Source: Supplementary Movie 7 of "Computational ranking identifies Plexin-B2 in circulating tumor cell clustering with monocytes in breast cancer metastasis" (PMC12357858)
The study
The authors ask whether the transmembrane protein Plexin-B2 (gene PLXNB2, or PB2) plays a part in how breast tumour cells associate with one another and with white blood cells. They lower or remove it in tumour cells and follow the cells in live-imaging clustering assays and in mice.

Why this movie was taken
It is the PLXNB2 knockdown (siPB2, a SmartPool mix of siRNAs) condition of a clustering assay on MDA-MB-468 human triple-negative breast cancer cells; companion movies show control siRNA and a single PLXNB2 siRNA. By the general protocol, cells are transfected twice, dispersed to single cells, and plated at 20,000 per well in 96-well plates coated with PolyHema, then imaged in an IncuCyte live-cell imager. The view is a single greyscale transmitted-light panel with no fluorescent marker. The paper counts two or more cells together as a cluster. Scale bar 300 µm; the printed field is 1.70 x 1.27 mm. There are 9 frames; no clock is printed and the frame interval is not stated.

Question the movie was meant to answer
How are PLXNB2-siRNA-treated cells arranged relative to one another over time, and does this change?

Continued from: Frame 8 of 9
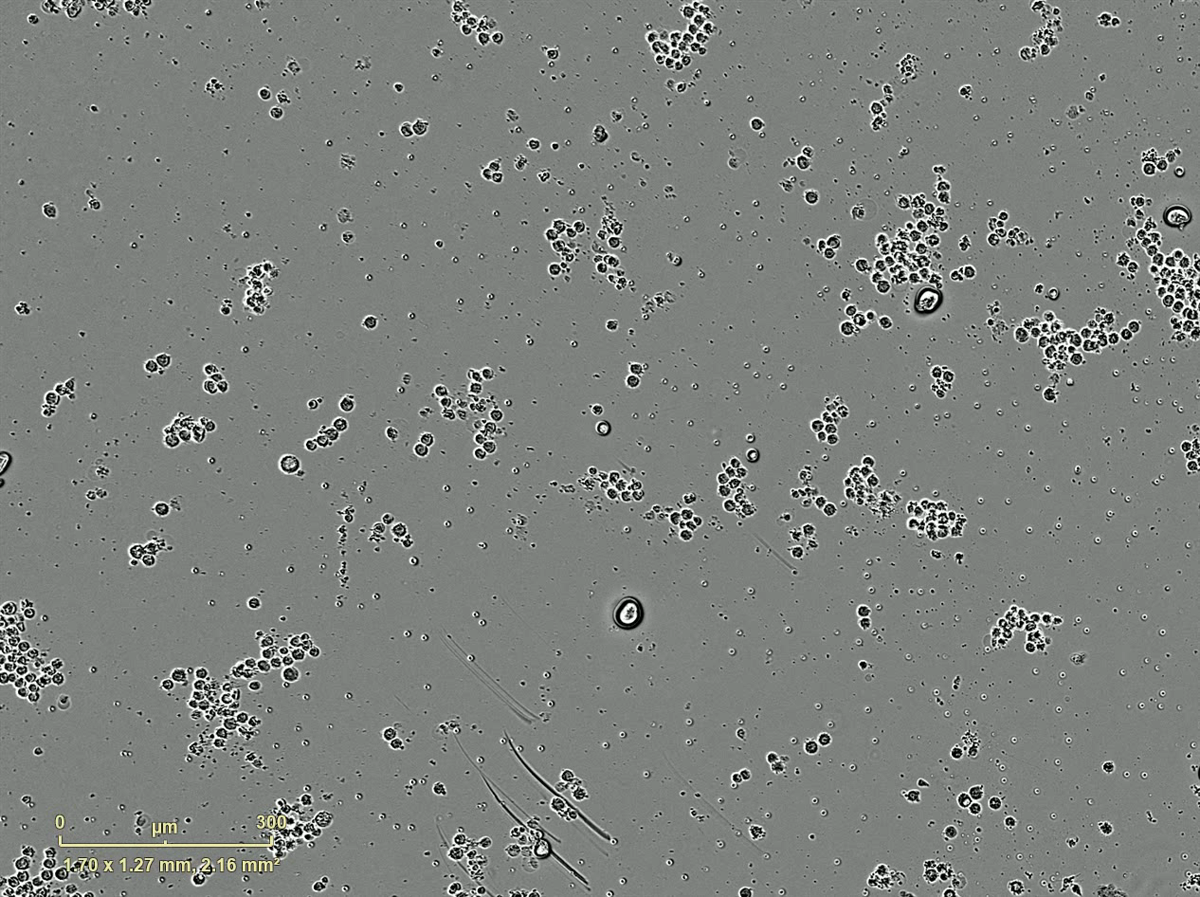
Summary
On PolyHema the MDA-MB-468 cells cannot attach and spread, so they stay round and neighbours are their main possible anchorage. Moving medium probably brings them together, and surface adhesion probably holds some of the contacts. No clock or interval is given, so times are frame numbers; frame 9 repeats frame 8, so there are eight time points.

In frame 1 the cells were evenly scattered, about half single and the rest in pairs and small groups. By frames 2-3 the lower right quarter had lost roughly two fifths of its cells, groups of four to ten were common, and the largest held about twenty cells. By frames 4-5 group joined group, giving rafts of about thirty. In frames 6-7 rafts reshaped, apparently merging in some places and loosening in others; the largest held roughly fifty cells in frame 7. In frame 8 several of about thirty or more remained and growth had levelled off. Singles fell from about half of the cells to about a fifth. Cells kept round, separate outlines, so junctions did not visibly compact the groups, except perhaps one of about twenty in frame 8. Granular bodies and irregular fragments, probably from dying cells, appeared early and lodged in clusters; many tiny ring-like specks are instead fixed to the well floor.

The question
The PLXNB2-siRNA cells begin mostly dispersed, as singles and small groups (frame 1), and become unevenly gathered into loose, bead-like groups and rafts (frames 3-8). The change is clear: clusters grow and singles become fewer, but contacts appear reversible and compaction is minimal. Frame 1 against frames 3 and 7 shows the gathering; frames 5-8 show the remodelling.

The companion movies put this in context. Control-siRNA cells start at similar density but gather sooner and into far larger rafts, with a network of over two hundred cells by frame 3 and about two thirds of cells in groups of ten or more at the end, against under half here. Single-siRNA cells stay in smaller groups, with fewer cells left. That ordering fits poorer clustering after knockdown. But flow also carried many more cells into the control field (about 1,000 against 640 at frame 5), and in its sparser half the late share of cells in big groups (30-49% in frames 6-8) was like that here (44-49% in the same half). Crowding and adhesion are therefore not separated, one field each is no statistic, and drift prevents cell tracking. Several wells, matched density and viability, and proof of knockdown are needed.

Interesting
First, the cells aggregate without compacting. Control rafts are equally bead-like, and this line forms loosely adhered spheroids in other work (PMC13116449) although it expresses E-cadherin (PMC5530912), so looseness is probably a trait of the line. I am confident of the looseness, less of its cause. E-cadherin and phospho-myosin staining would test junctions and contractility. A shear test with PLXNB2 re-expression would show whether knockdown adds weakness, as Plexin-B2 loss does in stem-cell aggregates (PMC8517024).

Second, granular remains collect on and between clustered cells, in the control too. Dead cells could be trapped, act as sticky bridges through released DNA, or form weak links. I am fairly sure of the association and unsure of its role. Annexin V and a membrane-impermeant dye, with DNase or a caspase inhibitor, would test this.

Third, an unusually large cell, about one and a half times its neighbours' diameter, sits at a group's edge in frames 4-7, and one lies alone in frame 8. Oversized single cells are already present in frame 1, so such cells need not arise during clustering. They could be polyploid, fusion products or swelling before death, and may adhere differently. Identity between frames is uncertain. DNA and membrane labels with frequent imaging would help.

